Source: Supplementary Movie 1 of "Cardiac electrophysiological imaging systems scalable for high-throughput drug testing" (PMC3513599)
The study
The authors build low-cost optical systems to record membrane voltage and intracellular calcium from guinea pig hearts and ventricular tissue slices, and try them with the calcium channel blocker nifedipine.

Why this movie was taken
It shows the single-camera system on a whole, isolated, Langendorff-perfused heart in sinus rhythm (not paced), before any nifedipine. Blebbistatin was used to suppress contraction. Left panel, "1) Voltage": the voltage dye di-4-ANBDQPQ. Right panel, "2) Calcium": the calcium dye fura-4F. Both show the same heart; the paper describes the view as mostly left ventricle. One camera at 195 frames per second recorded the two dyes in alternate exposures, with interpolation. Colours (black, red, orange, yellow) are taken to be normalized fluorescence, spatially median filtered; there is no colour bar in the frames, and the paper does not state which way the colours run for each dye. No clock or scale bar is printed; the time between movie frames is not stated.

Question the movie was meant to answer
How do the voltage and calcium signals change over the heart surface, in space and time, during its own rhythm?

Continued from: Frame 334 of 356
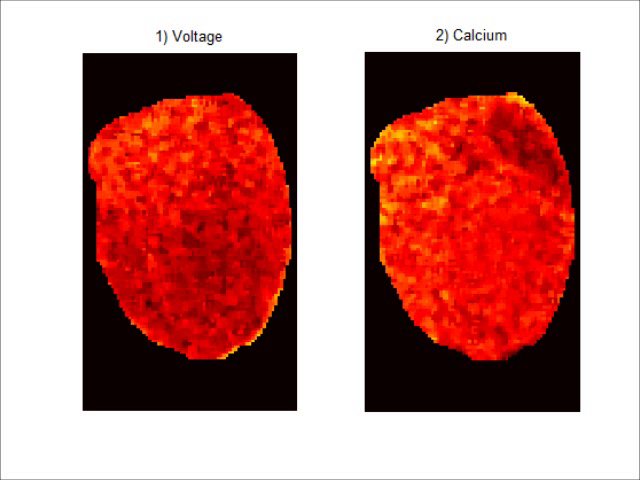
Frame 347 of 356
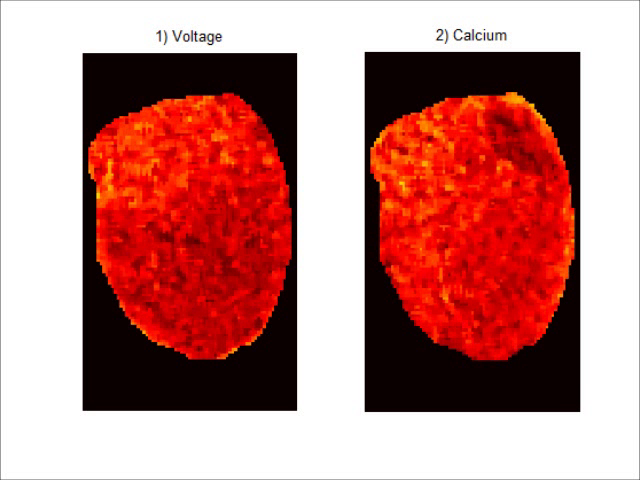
The ventricle rests while it removes more of its remaining calcium. Its voltage stays low, with no broad change beyond flicker, so inward-rectifier potassium current is probably holding the myocytes near rest. Over the new images, ventricular calcium falls modestly everywhere, to about a seventh of its peak rise on both the early-activated and basal-patch sides. Continued clearance by SERCA and sodium-calcium exchange fits this. The basal-patch side looks higher only because its displayed baseline is higher, as it was before the beat, so the returning gradient probably reflects uneven dye or normalization rather than slower clearance. Calcium still exceeds the low atrial area, though by less.

Atrial voltage strengthens slightly on the basal-patch side, just above the groove, sharpening the border there. This could be the start of another sinus-driven atrial beat, as at frame 47, but it is small, lies within the range this tissue showed before the beat, and lacks a matching calcium rise. It also rises in step with the alternating voltage and calcium margins, so slight motion is more likely. A steep rise across the atrium, followed by calcium, would settle it.

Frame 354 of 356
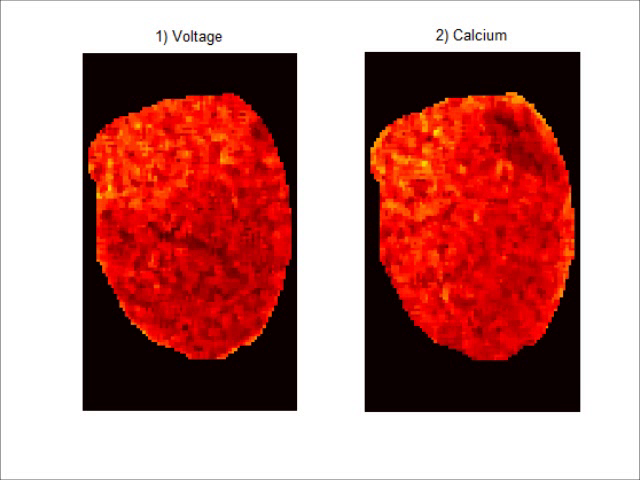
The ventricle remains at rest with its calcium transient almost cleared, and the atrium has not clearly begun another beat. Only one new image appears in this interval. In it, atrial voltage stays slightly raised above the groove but does not climb, so the possible sinus-driven onset I noted at frame 347 gains no support. One image is too little to exclude an early, slow start.

Atrial calcium looks slightly stronger on the basal-patch side. Without a preceding voltage upstroke, this is more likely flicker or slight motion than release triggered by L-type current. Ventricular calcium on that side softens a little, probably the tail of SERCA and sodium-calcium exchange clearance, though the change barely exceeds the grain.

Both maps now resemble their pre-beat patterns, including low calcium by the opposite wall. The heart has therefore shown one complete cycle: atrium before ventricle, and voltage before calcium in each chamber. A regular rhythm cannot be judged from one cycle.

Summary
The heart completes about one sinus-driven cycle, with atrium before ventricle and voltage before calcium in each chamber. The movie has no clock; a new image appears every five frames, so times are movie frames, converted by assuming one image per exposure, about 5 ms. Atrial voltage starts rising by frame 47 and is clear by 62. Atrial calcium follows and is high by 99, while the ventricle stays quiet beyond a sharp border, probably the atrioventricular groove. The ventricle begins depolarizing near 107 and clearly does so by 122, with calcium release just starting, as L-type current triggering sarcoplasmic reticulum release would predict. It is in its plateau with high calcium at 167, moves into repolarization by 257 and has largely repolarized by 302. Its calcium is still raised then and is almost cleared by 354, probably by SERCA and sodium-calcium exchange. Conduction through the AV node and Purkinje network, and the individual currents and transporters, are inferred from other work.

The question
The movie answers it partly. The sequence is clear: atrial voltage then calcium (47–99), ventricular voltage then calcium (107–167), then voltage recovery before calcium clearance (257–354). Calcium trails voltage by nearly three images at half-rise in both chambers, about 14 ms. Ventricular action potentials last about 33 images at half height, near 170 ms, which is plausible beside the 172 ms reported at 90% recovery in isolated guinea pig ventricle (PMC10650485). In space, the ventricle's centre and apical half toward the opposite wall lead and the basal-patch side lags by about one image. Each location appears scaled to its own range, so resting and peak levels should not be compared between regions; in proportion, calcium clears at a similar pace across most of the ventricle. Smoothing blurs upstrokes, so conduction velocity remains unanswered. Beat regularity does too, because no second atrial upstroke appears. The margins alternate about every 46 frames throughout, even before excitation, so that motion is probably passive rather than contraction.

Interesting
First, the atrium activates about twelve images before the ventricle, near 60 ms, with a stationary border between them (62–122). This could allow AV delay to be measured optically. I am fairly confident of the two chambers, less so of the exact anatomy. An electrogram and a matched anatomical image would test it; nifedipine should lengthen the delay by slowing AV nodal conduction.

Second, atrial voltage rises again with the ventricle and falls with it, but atrial calcium does not (107–302). Deeper ventricular light reaching the red-excited voltage dye would explain this (PMC7456775). I am moderately confident; it means atrial action potential duration cannot be read here. Imaging during AV block, or with the atrium lifted away, would test it.

Third, ventricular recovery is spread over about five images and activation over about one, with earliest recovery near the atrial border (122, 257, 302). Local action potential durations probably differ. I am moderately confident, because atrial light near the border, motion and noise could contribute. Maps over many beats, during pacing from different sites, would test it.

